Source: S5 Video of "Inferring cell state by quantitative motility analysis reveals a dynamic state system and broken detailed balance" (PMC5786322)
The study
The authors film cultured mouse cells (embryonic fibroblasts, myoblasts and muscle stem cells), track each cell's centroid, compute 79 motility features from each path with their software Heteromotility, and group cells by those features.

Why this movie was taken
It is an example of the muscle stem cell recordings. Cells were sorted from limb muscles of adult C57Bl/6 mice, plated on sarcoma-derived ECM and filmed from about 24 h later, as they leave quiescence in culture. Some wells had FGF2 (5 ng/mL) and others none; which is shown here is not stated. Single panel, DIC, 20X objective, no fluorescent marker. Coloured boxes tag the tracked cells only; the number is the motility group assigned by clustering, and the colour merely tells cells apart. Small coloured circles mark positions each cell has visited. T01 to T63 appears to be the frame number; imaging was at 6.5 min per frame. No scale bar.

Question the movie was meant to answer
How do individual muscle stem cells move and look over several hours, and do cells with different group numbers differ?

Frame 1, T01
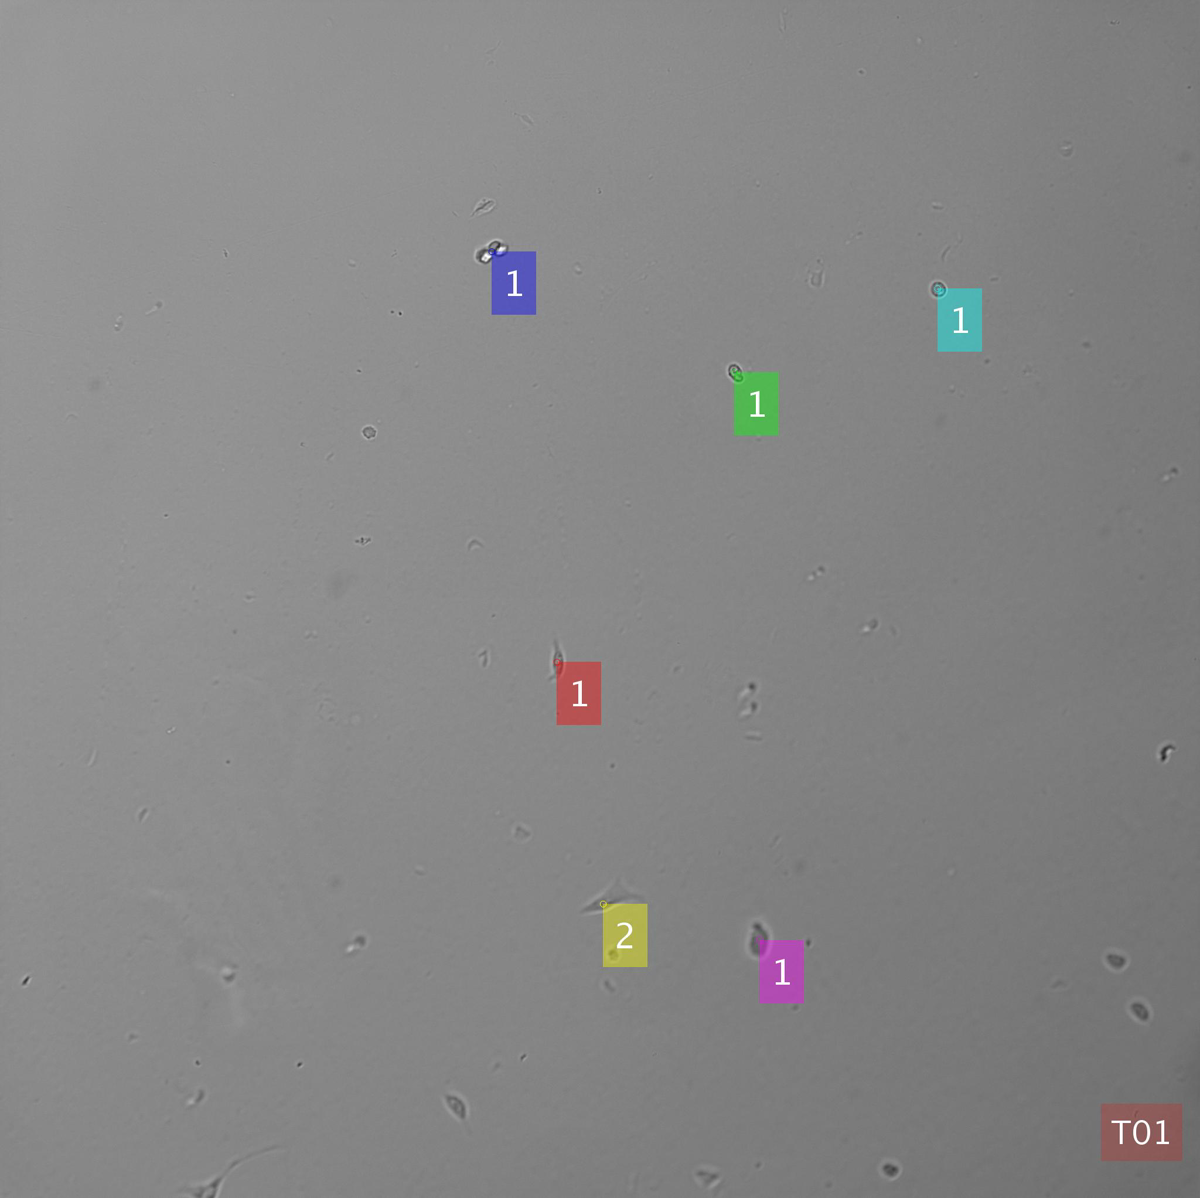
Muscle stem cells (satellite cells) normally sit quiescent between a muscle fibre and its basal lamina. Injury activates them: they enlarge, re-enter the cell cycle and crawl toward damage, with actin polymerisation pushing the front, integrins gripping laminin and collagen, and myosin II pulling up the rear. Sorting and plating trigger much of this program too. Roughly a day later, each cell on this laminin-rich matrix is probably at its own point along that path, and the experiment asks whether motility alone reveals where.

The cells are sparse, so most should move with little contact from neighbours, and they already differ in shape. The lone tracked group 2 cell is flattened and drawn into several thin points, so it has adhered firmly and is extending protrusions in more than one direction, without one clear front. Most group 1 cells are small and compact: one is round, one oval, one dark and dense. That fits weak spreading, although poor health could look similar. One group 1 cell is a slim spindle, so the group is not simply the unspread cells. The fifth group 1 tag sits on two touching, very refractile bodies with sharp, angular edges. They may be rounded cells, but dead cells or debris would look like this too, and touching is not evidence of division. Tracks have only begun, so speed and persistence are not yet visible.

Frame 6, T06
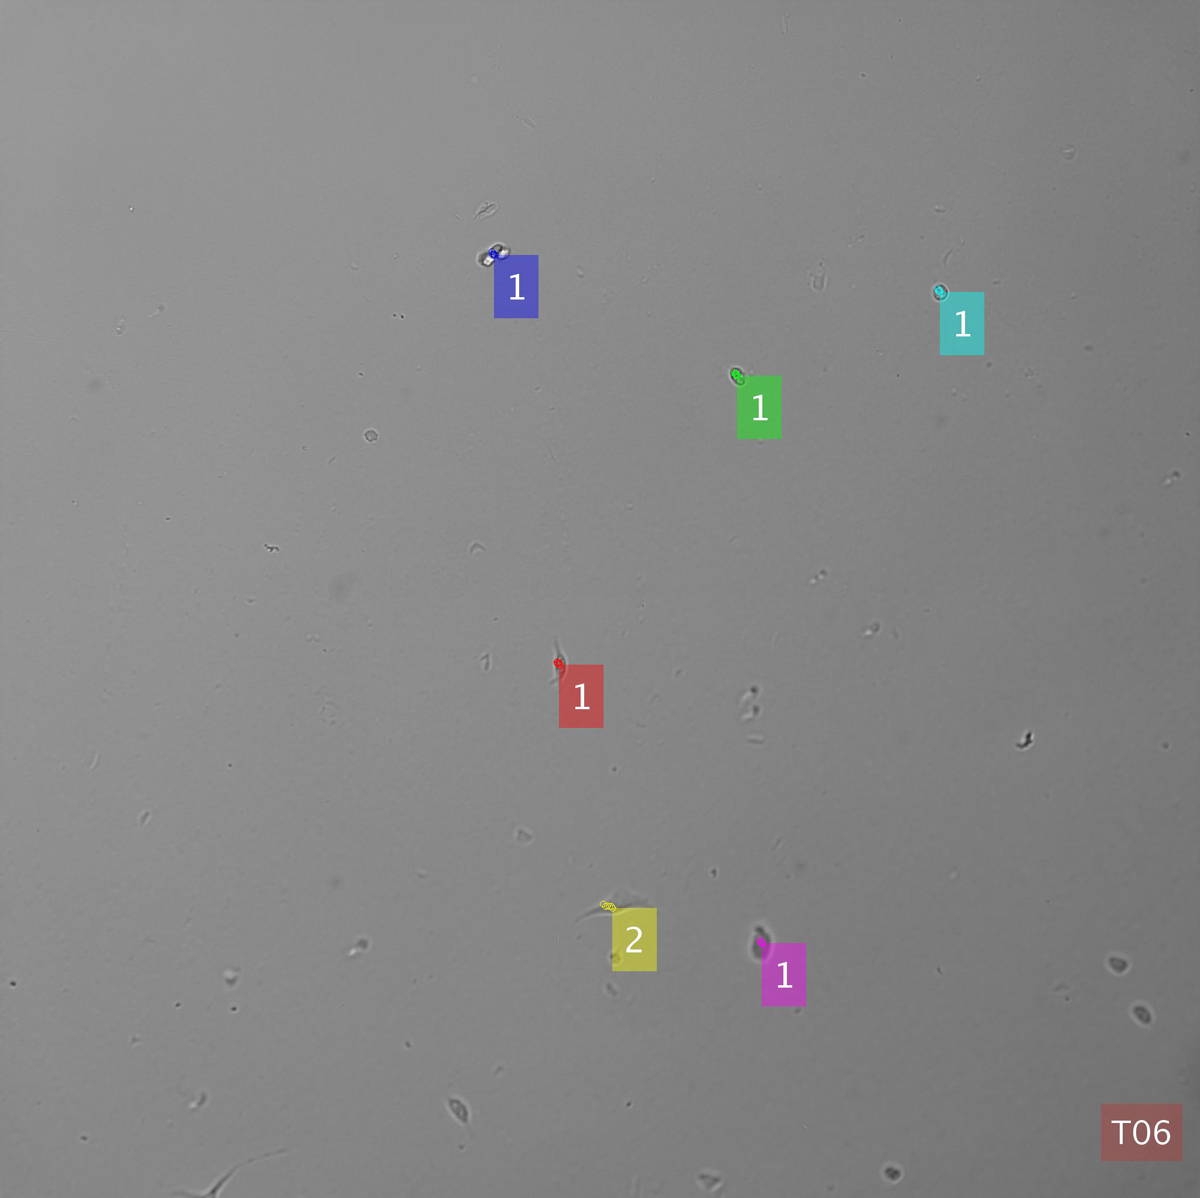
The group 2 cell is stretching along one axis over these roughly 30 minutes, the first sign of motility differing between the groups. Its centroid advances in small steps in one direction, while the opposite end pushes out about as far the other way, as a longer, thinner process. Probably actin-driven spreading is working at both ends, while the point on its side flattens back. The cell is therefore stretching more than relocating, and a centroid track alone cannot separate the two.

The group 1 cells barely move: their visited positions pile up, and their slight common shift is stage drift. The spindle cell also stays put, so an elongated shape alone does not mean migration. The touching refractile pair keeps exactly the same outline. That says little about division, because on muscle fibres sister satellite cells can stay together for hours and unrelated cells can also form doublets (PMC3157006).

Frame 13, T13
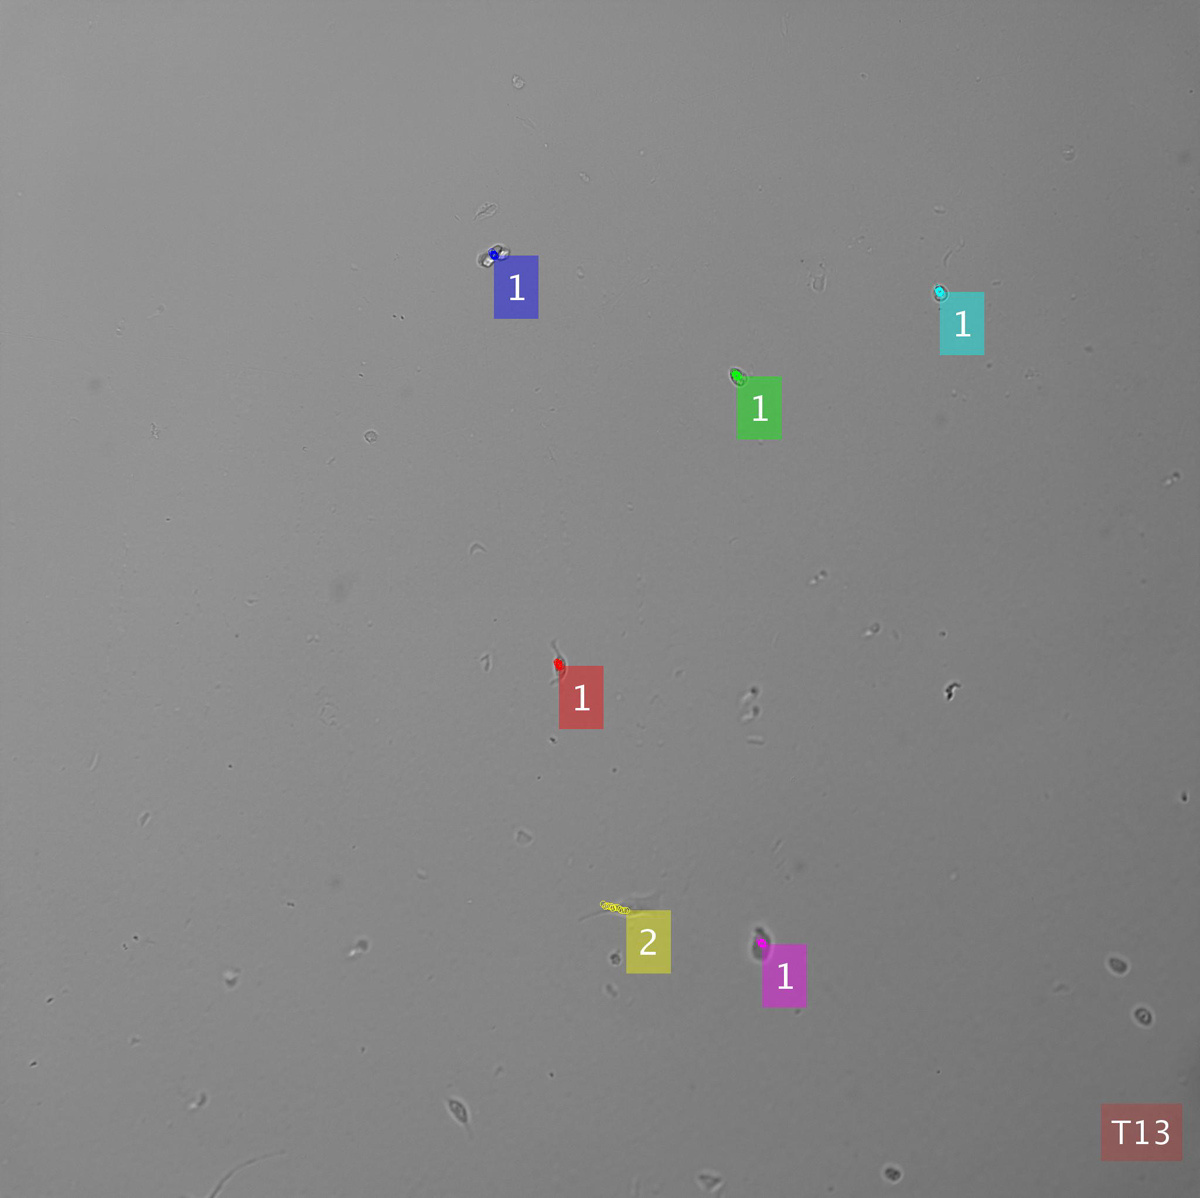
The group 2 cell is now relocating its body, because over these 45 minutes its broad part has advanced, leaving mainly a thin process where it used to lie. The front is a wide, faint, thin sheet, consistent with a lamellipodium, although the tag hides part of it. The tail tip has barely moved, so the rear probably still adheres and the cell also stays stretched. The centroid follows a nearly straight line, about half again as fast as before. Such persistence suggests a stable front-rear polarity, probably with Rac-driven actin assembly ahead and RhoA-myosin tension behind. Without a visible cue, its direction may be intrinsic.

The group 1 cells stay put, including the spindle and the dark compact cell nearest the group 2 cell, so the migration is not a shared flow or drift. The spindle keeps its process at full length. The oval group 1 cell changes shape in place, with a small pale lobe swelling on one side. The touching pair shows no change in outline, with none of the edge activity expected of spreading cells.

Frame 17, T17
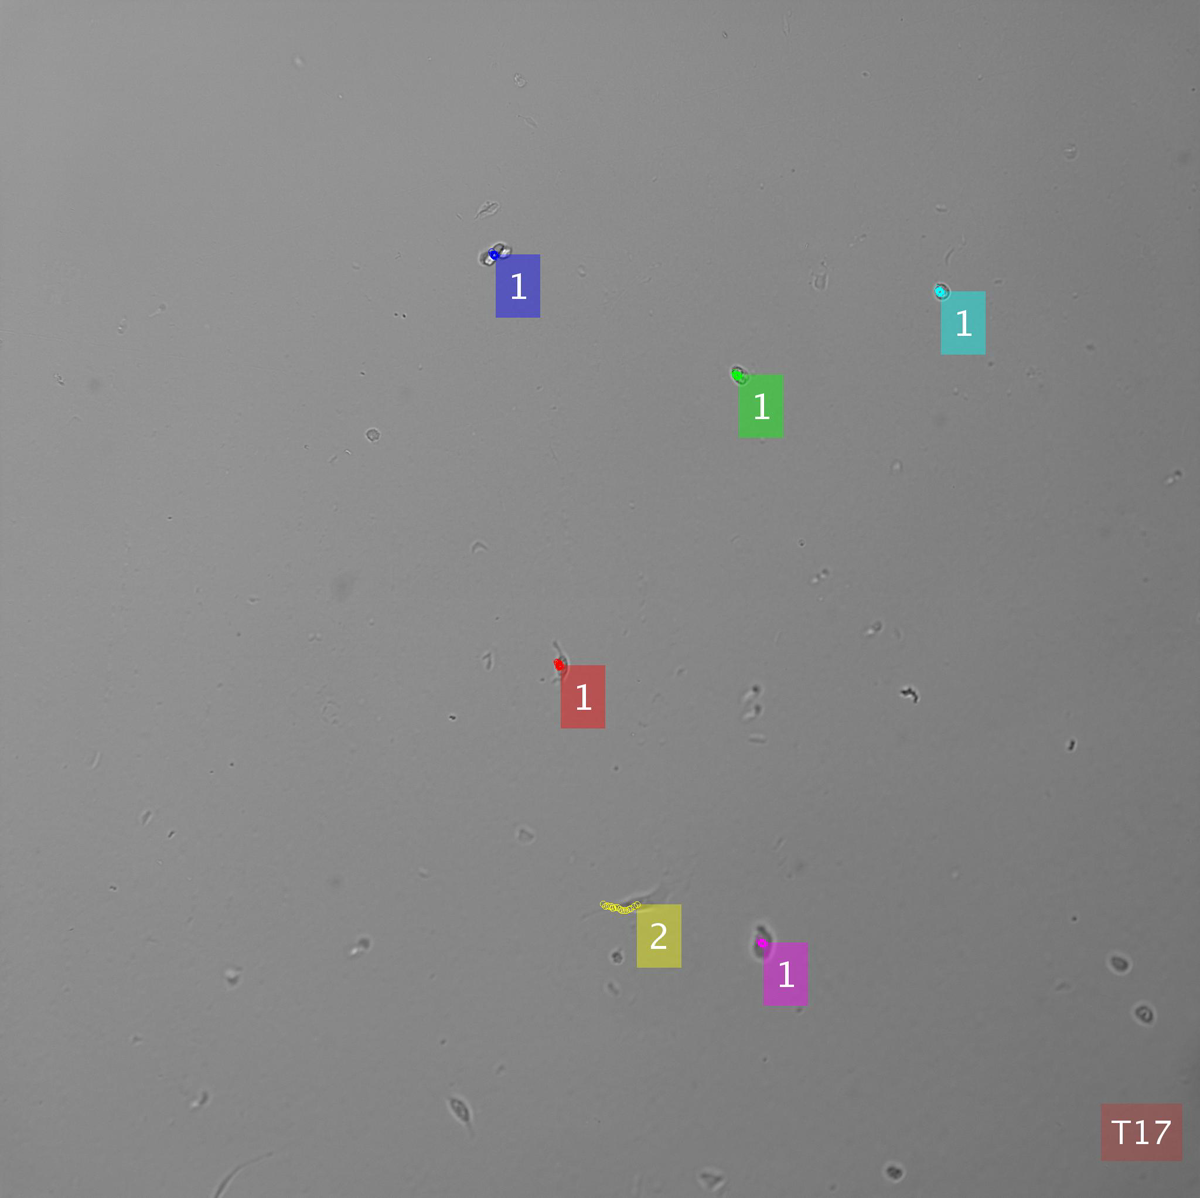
The group 2 cell is changing course, pulling its body toward one side of its front over these roughly 26 minutes. The broad, faint sheet is narrowing: one edge has become sharply outlined and a faint point projects beyond it, though part of the sheet remains. The centroid path bends toward that point, with slightly longer steps late in the turn. Actin assembly and new adhesions are probably concentrating there while the sides contract, so the cell keeps its front-rear axis but steers it. The straight path in the last note was therefore only temporary.

The new heading points the cell past its dark compact group 1 neighbour, but the gap between them is still closing and no contact is visible. Contact repulsion therefore lacks support; competition between its own protrusions is a simpler guess. The tail persists as a fainter thread, so the rear has not clearly released.

The group 1 cells still occupy their original spots. The spindle's process has just begun to shorten from its tip, while the touching pair is unchanged.

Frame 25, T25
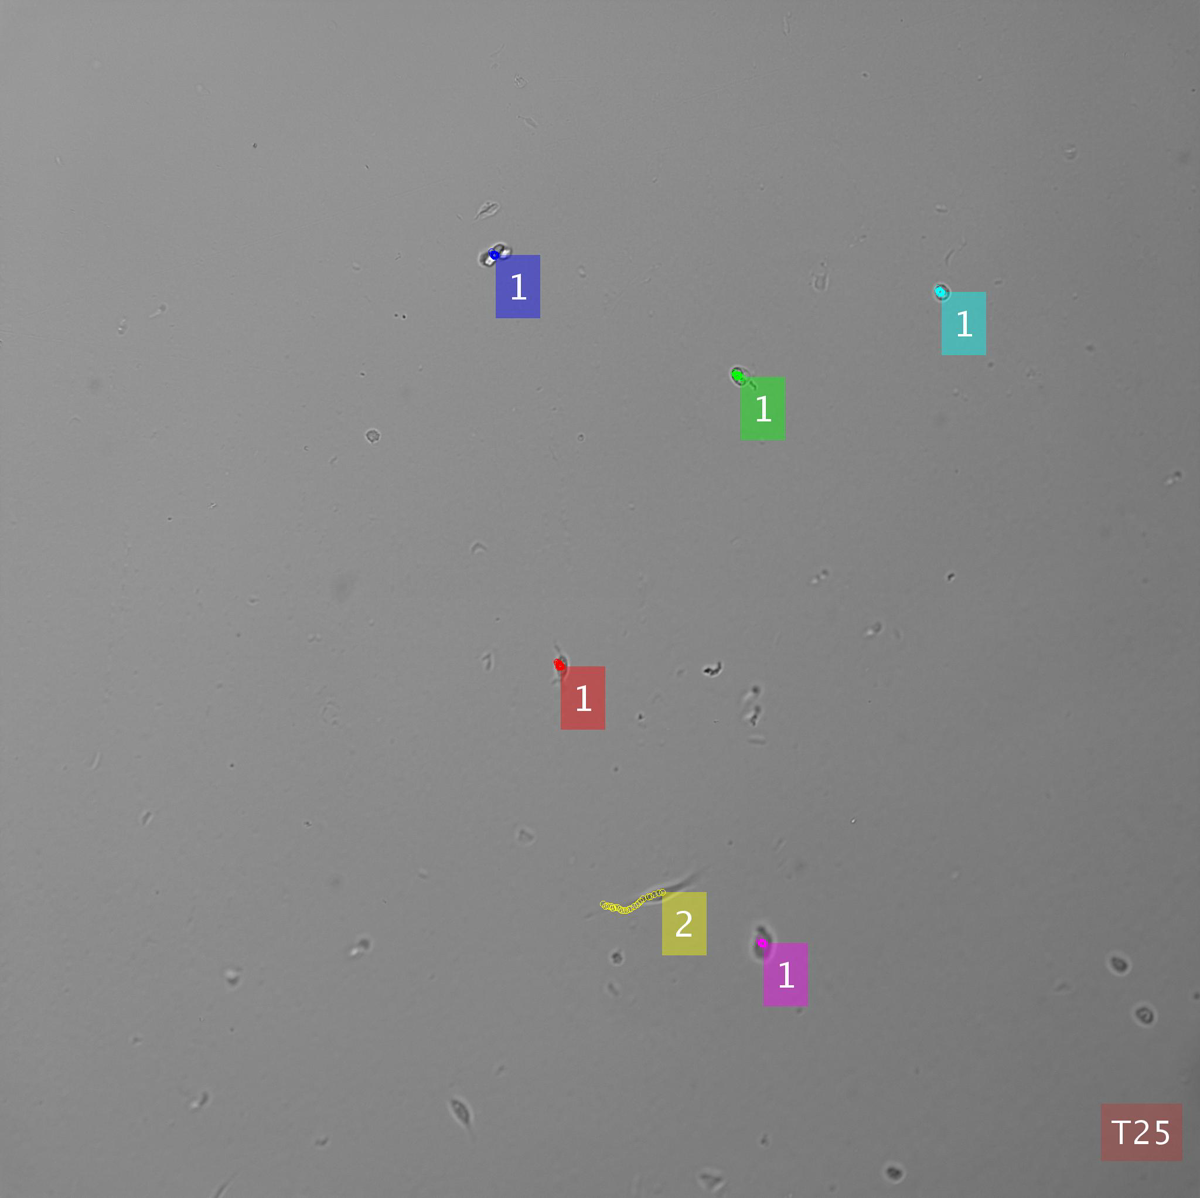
The group 2 cell has committed to the course it took in the turn and is now crawling as a slim spindle. Over these 52 minutes the last of the sheet closed into one narrow process, the body followed, and the centroid moved about twice as fast as in the first hour, with no reversal. Narrowing the front probably concentrates actin assembly and new adhesions at one tip, so fewer protrusions compete and more of the effort becomes displacement.

A faint thread still marks the old rear position, well behind the body, and its end is only starting to slip forward. It is probably a retraction fibre held by residual adhesions, and my earlier view that the cell was mainly stretching now looks weaker.

The group 1 spindle is doing the opposite: it stays in place and is losing its process. The process thins next to the body until no connection is visible, leaving a short remnant on the matrix. Failing adhesion or cortical contraction could both do this. The oval group 1 cell develops a pale, thin-walled bulge, which resembles a membrane bleb. The touching pair remains unchanged after about 2.6 hours, so inert bodies or debris look more likely than fresh daughters.

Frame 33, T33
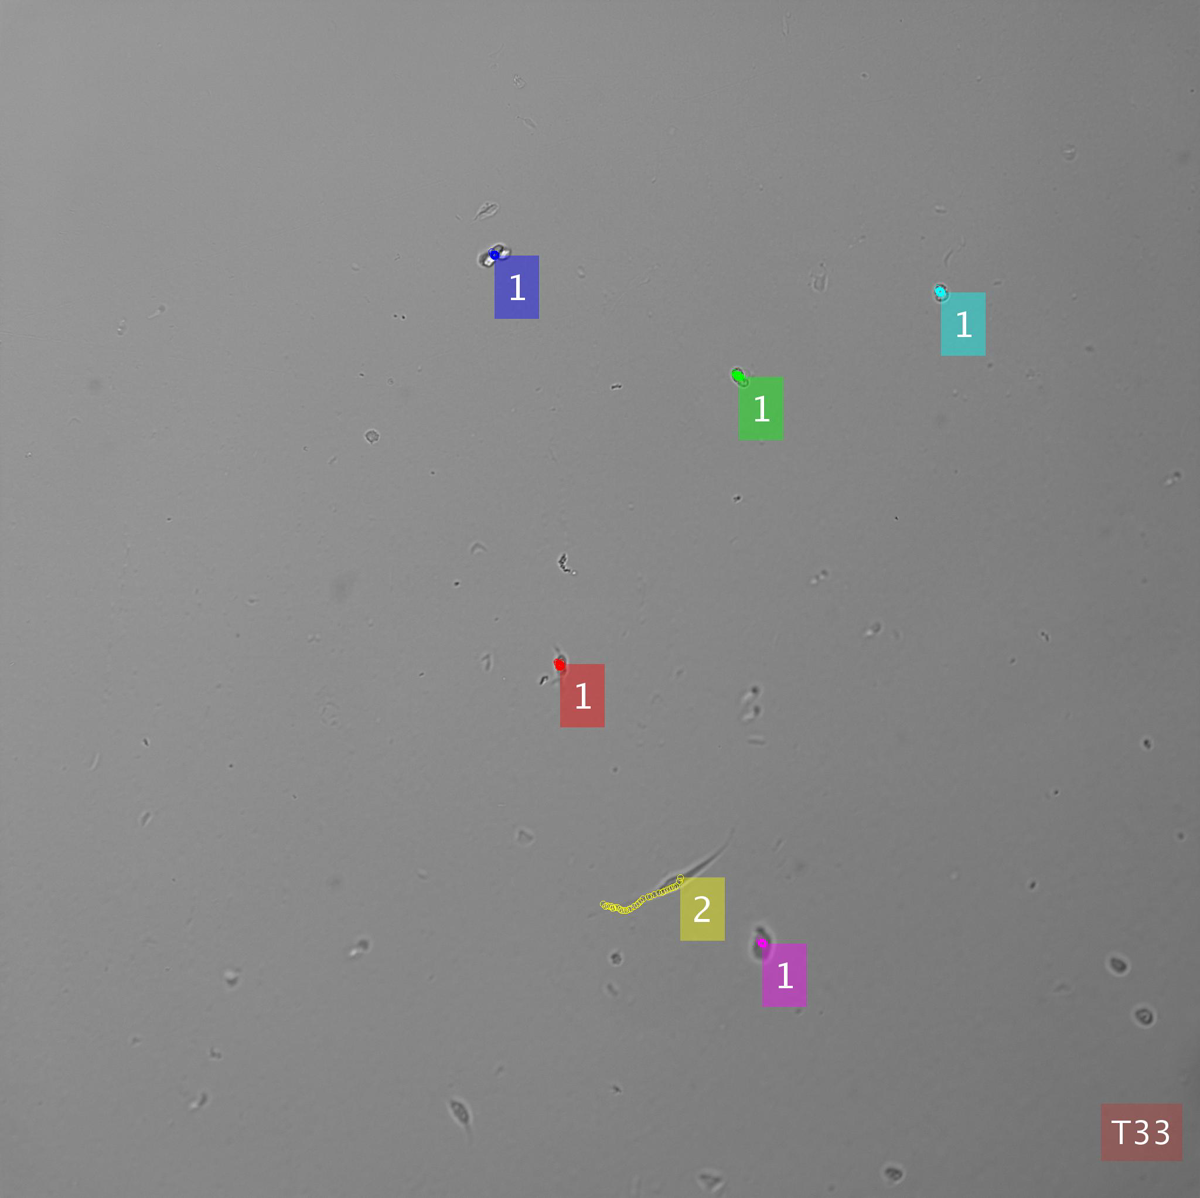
The group 2 cell is steering again, and its front turns before its body does. Over these 52 minutes the leading process grew longer and curved to a steeper heading, with its tip advancing about twice as far as the centroid. The centroid kept to the old line and veered toward the process only at the end, as the process straightened; that last sideways step may partly reflect the changed outline. Actin assembly and new adhesions at the tip probably set the heading, and myosin tension then draws the body along. Centroid steps are somewhat shorter than before, so more of the effort may be going into stretching than displacement. The old rear thread remains, fainter and slightly shorter.

The group 1 cells stay in place even though loose fragments drift past in the medium, which suggests they are attached rather than merely resting there. Two still remodel where they sit. The spindle is rounding up beside the remnant of its lost process, and the oval cell has pinched into two lobes with a pale bulge at one side. Staying in place therefore does not mean being inactive. The refractile pair, by contrast, shows no change at all.

